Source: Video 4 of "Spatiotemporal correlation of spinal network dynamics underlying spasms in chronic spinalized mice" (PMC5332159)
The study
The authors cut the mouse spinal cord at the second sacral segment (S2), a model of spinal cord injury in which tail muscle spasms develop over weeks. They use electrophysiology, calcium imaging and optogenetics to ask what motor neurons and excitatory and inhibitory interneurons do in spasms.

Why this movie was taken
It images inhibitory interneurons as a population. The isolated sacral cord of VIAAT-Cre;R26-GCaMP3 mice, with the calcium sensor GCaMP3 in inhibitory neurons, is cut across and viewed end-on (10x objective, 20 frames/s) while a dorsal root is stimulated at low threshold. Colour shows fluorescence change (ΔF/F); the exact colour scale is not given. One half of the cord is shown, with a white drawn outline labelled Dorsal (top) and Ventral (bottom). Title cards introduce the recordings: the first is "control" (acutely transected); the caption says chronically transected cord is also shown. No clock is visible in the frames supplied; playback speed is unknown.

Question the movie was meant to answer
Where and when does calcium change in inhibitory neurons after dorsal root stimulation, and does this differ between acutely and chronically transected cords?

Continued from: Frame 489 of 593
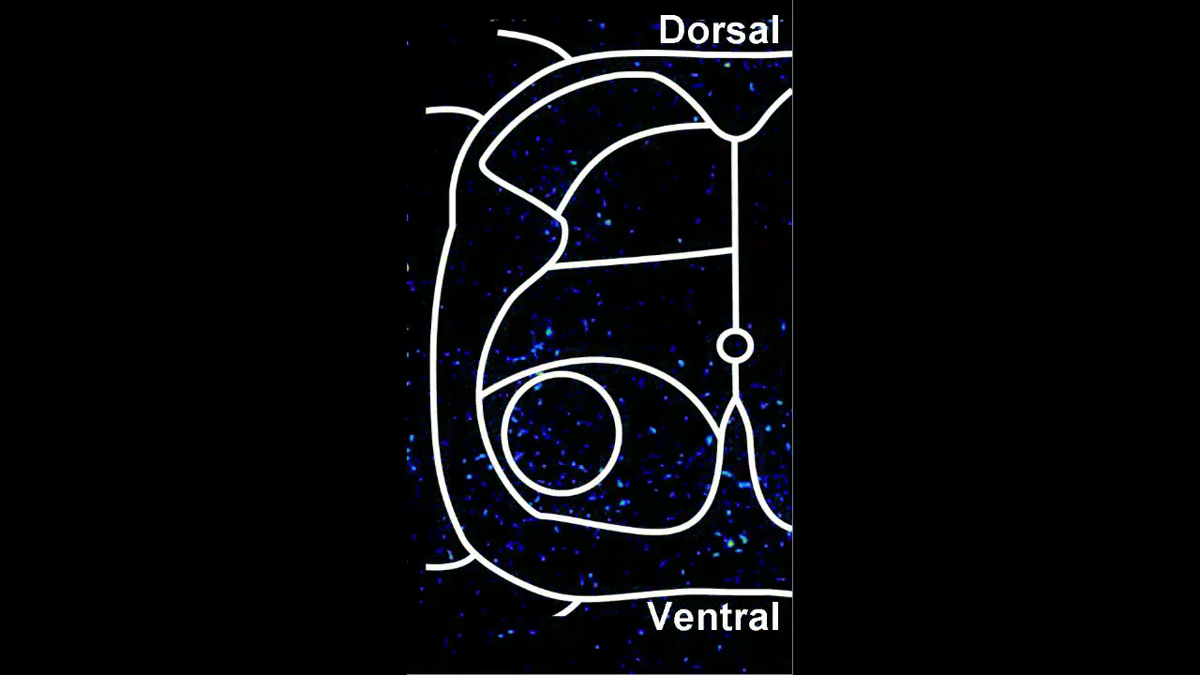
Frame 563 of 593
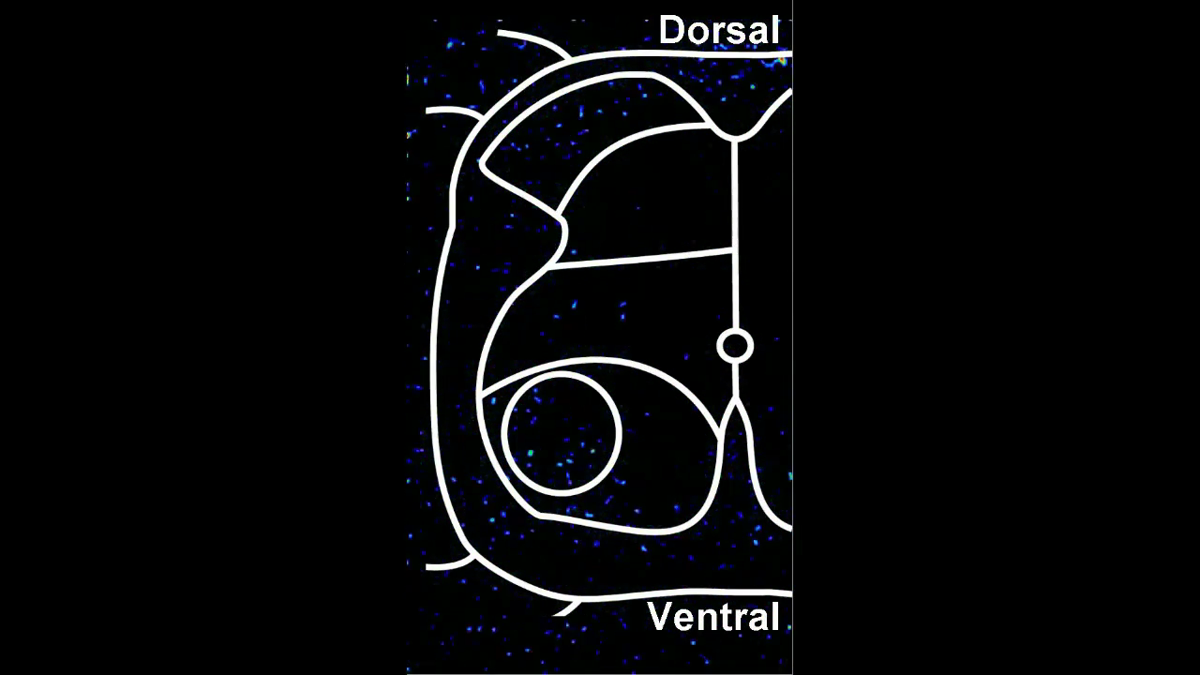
The lesioned cord's inhibitory network finishes its return to rest, and no second burst follows. A few raised points linger on both sides of the ventral midline early on, then thin to isolated specks, as expected once polysynaptic drive has stopped and calcium extrusion has caught up. Points in the motor pool come and go without building, which is no more than flicker.

The deep dorsal horn and medial intermediate zone are now almost empty, whereas weak specks covered the grey matter before the stimulus. Specks outside the cord remain at least as common as they were then, so the loss is confined to tissue that carries the sensor. Spontaneous firing depressed after the burst could do this, but the thinning had begun before the stimulus, and the control lost its resting specks before any stimulus too. Bleaching or slow baseline drift therefore explains it better.

In these two recordings, then, the chronic cord's inhibitory neurons are recruited more widely and for longer than the control's, assuming similar playback. This cord gives no sign of lost inhibitory recruitment, but the strength of inhibition at motor neurons remains untested and no spasm is recorded here.

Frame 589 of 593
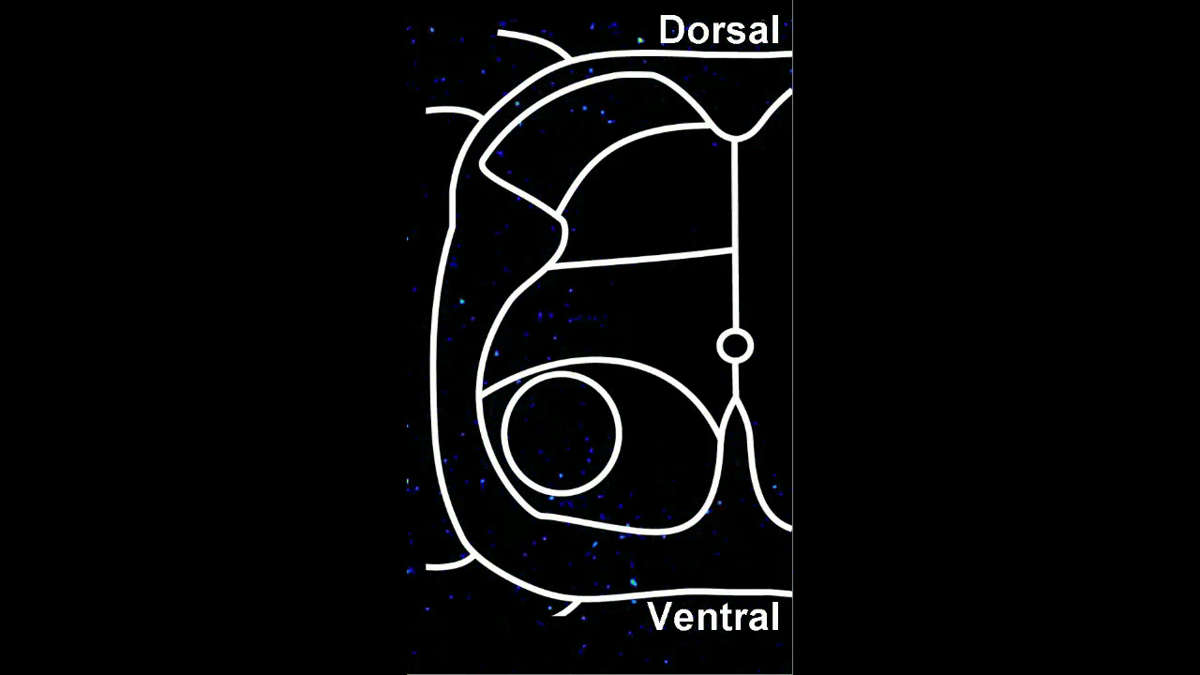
The lesioned cord's inhibitory network stays at rest to the end of the recording, with no late burst in the dorsal horn, intermediate zone, ventral horn or motor pool. Isolated points in and around the motor pool change position from one moment to the next without building into a cluster, so they are flicker rather than cells caught firing. The evoked response has therefore run its course: the network probably no longer receives enough polysynaptic drive to re-ignite, and calcium has been cleared, though sparse firing could still escape GCaMP3.

The remaining specks drop in one step early in this interval, in grey matter and outside the cord alike, and stay sparse. A single step shared with areas that lack interneurons is a change in recording or display, not in firing. The slower loss before it was different, being confined to grey matter, but it began before the stimulus, so it still points to bleaching or baseline drift more than to depressed spontaneous firing.

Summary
VIAAT-expressing interneurons release GABA and glycine to filter sensory input and restrain motor neurons. GCaMP3 reports their firing indirectly, through calcium.

In the acute control, calcium first rises about four movie frames after the stimulus marker, mainly in the outermost dorsal horn (126–131). It peaks at 137, falls to about a fifth by 143, has cleared by 150, and leaves no detectable ventral response.

In the lesioned cord, baseline is quiet at frame 403. A burst starts at 414, almost the same delay after the marker, along the outer-deep dorsal horn border. It reaches the top of the scale by 416–417 and peaks near 425. Activity spreads down the lateral grey matter to the intermediate zone, ventral horn and opposite medial ventral horn by 425–433. The dorsal signal has halved by 436, when the opposite ventral focus is still near its peak (438); that focus halves only by about 469. Decay quickens everywhere after about 468, reaching near-rest by 489 and rest by about 563.

Polysynaptic excitation probably sustains and relays this activity, while calcium extrusion and sensor unbinding shape its decay. No clear second burst follows in either cord.

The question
Partly. Calcium rises first in the dorsal horn in both cords, with similar delay and similar time to peak, so sensory input still reaches inhibitory neurons after chronic lesion. What differs is extent and persistence. The control response is dorsal and brief, at least half its peak for about 10 movie frames. The lesioned response extends deeper, ventrally and across the midline; its outer dorsal horn stays above half its clipped peak for about 20 frames, and the opposite ventral focus for about 45 (424–469). Inhibitory recruitment is therefore not lost in this lesioned cord.

The comparison rests on one recording per condition, with unknown colour scale, sensor expression and playback speed, so relative strength and true durations are uncertain. The marker lasts 19 movie frames in the control and 8 in the lesioned cord, so its end is not a fair reference. Resting signal had sunk to the display floor in the control before the stimulus, so a small ventral rise could be hidden. The movie does not show whether inhibition is effective at motor neurons, nor whether these responses accompany spasms.

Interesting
1. The opposite medial ventral horn peaks about 13 movie frames after the dorsal horn and outlasts it (425–477). Commissural relays could be recruiting inhibitory cells there. I am moderately confident in the delay, but not in the cell type; movement is possible, as signal also rises weakly beyond the ventral surface. Cutting the ventral commissure, blocking glutamate receptors and recording identified cells would test this.

2. The lesioned response centres on the outer-deep dorsal border and follows the lateral grey edge ventrally (417–433), suggesting afferent sprouting or strengthened relays. Confidence is moderate for this pattern, but low for the cause, since cut level or outline fit may differ. Afferent tracing, with histology of the imaged cords, would help.

3. Inhibitory cells seem to lead excitatory ones in lesioned cords. Here the dorsal burst begins 5 movie frames after the marker and peaks at about 16; in the study's excitatory-neuron recording (Video 3) the large dorsal rise begins about 20 frames after its marker and peaks at about 42. Early inhibition may therefore fade while excitation is still building. Confidence is low to moderate, because the cords differ and equal playback is assumed. Imaging both populations in one cord, with ventral root recording, would test it.

